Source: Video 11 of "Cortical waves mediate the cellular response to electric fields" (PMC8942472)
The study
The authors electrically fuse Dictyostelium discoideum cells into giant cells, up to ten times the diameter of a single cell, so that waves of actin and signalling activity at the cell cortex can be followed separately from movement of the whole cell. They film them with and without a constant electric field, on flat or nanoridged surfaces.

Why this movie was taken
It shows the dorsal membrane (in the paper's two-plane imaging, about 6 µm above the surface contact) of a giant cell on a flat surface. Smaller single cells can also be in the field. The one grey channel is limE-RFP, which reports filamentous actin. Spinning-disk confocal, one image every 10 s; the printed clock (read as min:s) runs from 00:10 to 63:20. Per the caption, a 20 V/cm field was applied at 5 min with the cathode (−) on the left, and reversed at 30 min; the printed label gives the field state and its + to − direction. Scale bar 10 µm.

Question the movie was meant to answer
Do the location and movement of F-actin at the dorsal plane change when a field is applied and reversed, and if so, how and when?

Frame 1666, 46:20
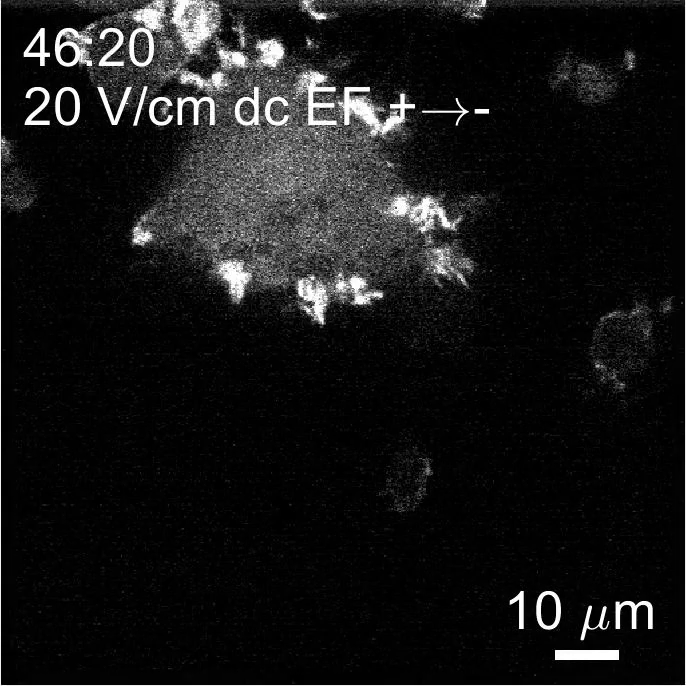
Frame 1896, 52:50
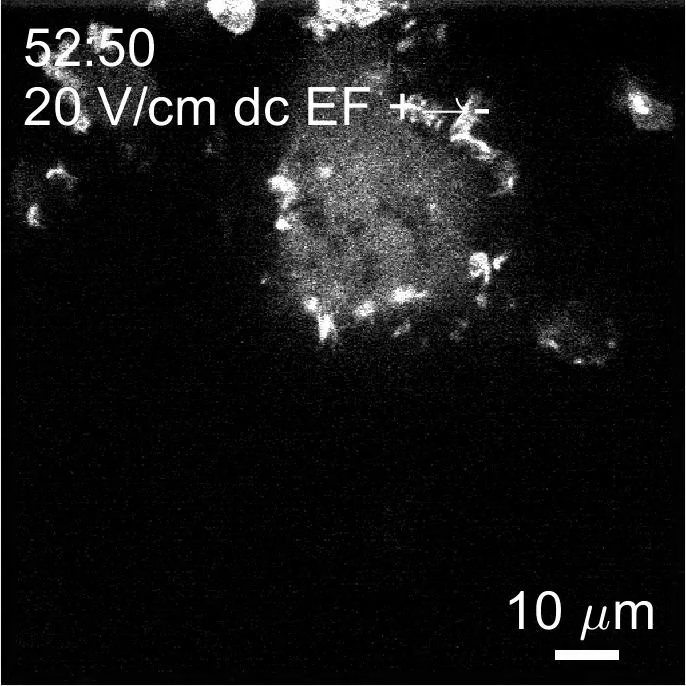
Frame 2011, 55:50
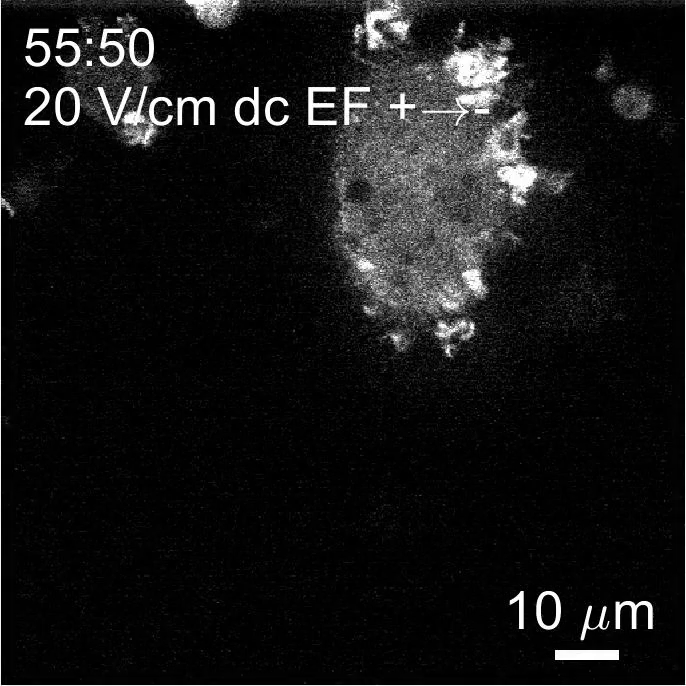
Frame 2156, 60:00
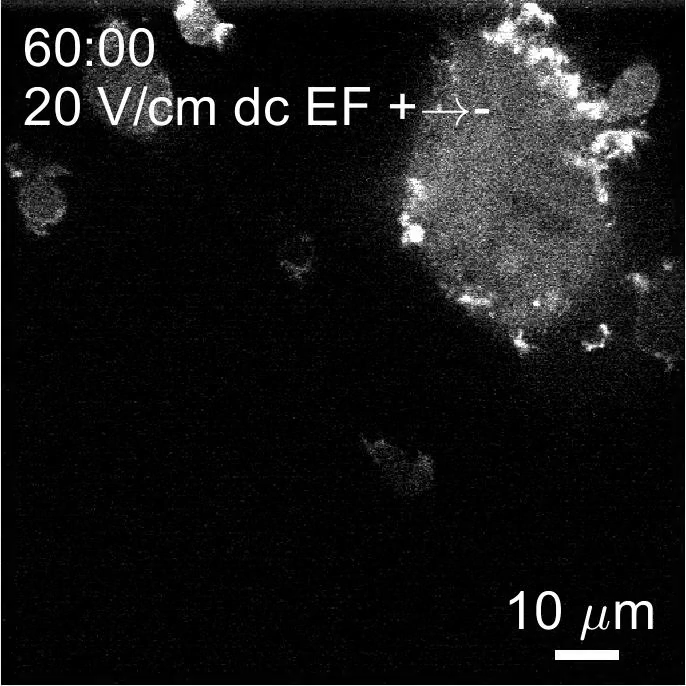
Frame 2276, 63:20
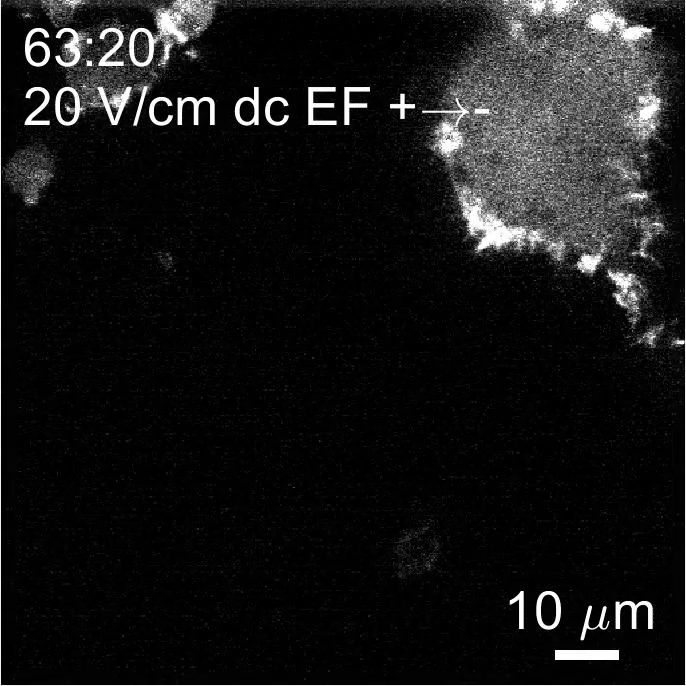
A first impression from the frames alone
F-actin firing may repeatedly travel round the cell edge from the lower margin into the rear, always in the same rotational sense. Seen: activity is dense on the lower margin at 49:30, reaches the lower anodal corner by 50:30 and lines the anodal flank by 51:40-52:30. A similar order recurs: the lower cathodal side at 57:10, the lower anodal corner at 58:40, compact anodal patches at 59:40-60:00. By 62:50-63:20 a dense band again fills the lower anodal corner. Inference: the re-firing rear may be invaded by a wave circulating along the margin rather than igniting by itself. A wave entering from the side could pass a field-imposed bias that only sets a local threshold. The row at 53:50-54:20, which broke up without climbing the flank, is a counterexample, so independent local firing remains possible.

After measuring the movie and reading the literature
Edge actin reached the rear sideways once
In one giant amoeba in an electric field, one of three suspected episodes shows actin activity spreading along the cell edge into the rear, but it also spread the other way, and a repeated one-way rotation was not found.

The claim was that F-actin activity repeatedly travels round the edge of this giant cell from the lower margin into the anode-facing rear, always in one rotational sense. In 1 of 3 proposed episodes a directed run into the rear is measurable. Two tests the wider claim needs cannot be run here: three-dimensional imaging of the side wall, and more flat-surface dorsal cells.

I outlined the cell and plotted limE against edge angle and time. From 49:30 to about 52:30 activity moved from the lower anodal corner up the anodal flank, about 100 degrees at roughly 10 um/min. Its angular speed, -13.7 degrees per minute, exceeds the -2.9 that cell translation would give to fixed structures, and the interior did not rotate with it. The last third contains a jump and may be separate firing. A shorter branch ran the other way from the same place; its score exceeds the shuffled control only narrowly. Two-way spread from a point is known: dorsal ruffles in fibroblasts split into two lateral pulses (PMC4289068).

The 57:10-60:20 order is visible by eye, but its speed matches translation and a stationary pattern scores best. The 62:30 band has no clear track leading into it, with few usable steps.

A fixed sense is not supported on the lower side. After 39 min steps are 283 clockwise to 137 anticlockwise, but 188 to 185 after removing cell translation; the opposite bias at 30-39 min (86:145) likewise becomes 91:86. At 53-60.6 min corrected motion runs toward the cathode on both flanks, which is opposite rotation and agrees with the paper's cathode-directed waves.

Several measurements point the other way. The upper right flank ran clockwise after 39 min, also when corrected (81:63). The basal rim of the same cell keeps a corrected clockwise excess (85:59 and 42:23). The 44-47 min run is mostly clockwise, though it stops before the rear. In Video 12, a cell on ridges, the flanks have opposite senses in the cell frame, but corrected counts are clockwise on both (33:13 and 12:7), and its field-free counts also lean clockwise. A weak rotational tendency is therefore not excluded; repeated circulation into the rear is not shown.

Whether basal waves climb the side wall is open: a basal ring meets the edge before dorsal patches there, but lag correlations for events 1 and 2 do not beat far-lag controls.

The passages and figures I examined do not report edge travel into the rear. I conclude: one sideways run seen in one cell, cause untested.

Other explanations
(1) Wave circulating in a fixed sense: about 0.08. For: event 1, the upper-right, basal and Video 12 clockwise counts listed above. Against: two-way spread; 188:185 on the lower side; opposite rotation on the two flanks at 53-60.6 min; 2 of 3 episodes without a directed run; no full turn seen.
(2) Basal waves climbing the side wall: about 0.18. For: basal ring meets the left edge about 57:30-58:10, dorsal patches there 59:10-60:00; 44-47 min r = 0.34 with basal 30 s later, above far-lag 0.24. Against: that order is basal after dorsal; event 1 r = -0.09 at zero lag, its 0.47 maximum is at the limit of the lag range and equals the far-lag maximum; event 2 r = 0.25 (basal 60 s earlier) against far-lag 0.36. Untested in depth: only two planes exist.
(3) Separate local flashes only: about 0.12. For: the jump in event 1, the 62:30 band. Against: near-continuous advance at 49:30-51:30.
(4) Body rotation or repeated frames as the cause of event 1: about 0.02. Interior turned +8 deg clockwise in event 1, -14 in event 2, -15 at 44-47 min, i.e. not with the late runs.

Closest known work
Nearest: PMC4289068 (opened). Circular kymographs of dorsal ruffles in disk-shaped fibroblasts; a wave splits soon after starting into two pulses running both ways. Same: two-way lateral spread. Left as new: one such event in a Dictyostelium giant cell entering the anodal rear in a field.
PMC8479871 (opened): Dictyostelium PIP3 waves guided and pinned at the contact perimeter, with changes of rotational sense; actin-inhibited, no field.
PMC7380942 (opened): GTPase waves from the front periodically reach the rear of MDA-MB-231 cells; not along an edge in one sense.
PMC8942472 (source, opened): field-guided waves.
PMC3914813, PMC11079865 (openings only): perimeter-travelling protrusions; PIP3 waves and membrane curvature.

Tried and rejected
Connected-component track counts merged branches and were too few. First segmentation gave no output. Wide basal interior band mostly undefined. Basal-dorsal lag test inconclusive for events 1 and 2. A simple mirror-image drift toward the rear on both flanks is not supported in the main cell (upper right 104:73 clockwise in the cell frame), and in Video 12 it does not survive translation correction (upper flank turns clockwise 33:13). I therefore dropped my earlier use of Video 12 as evidence against rotation. My earlier wording "clockwise-only" for 44-47 min was too strong: the anticlockwise score also exceeds the shuffle.

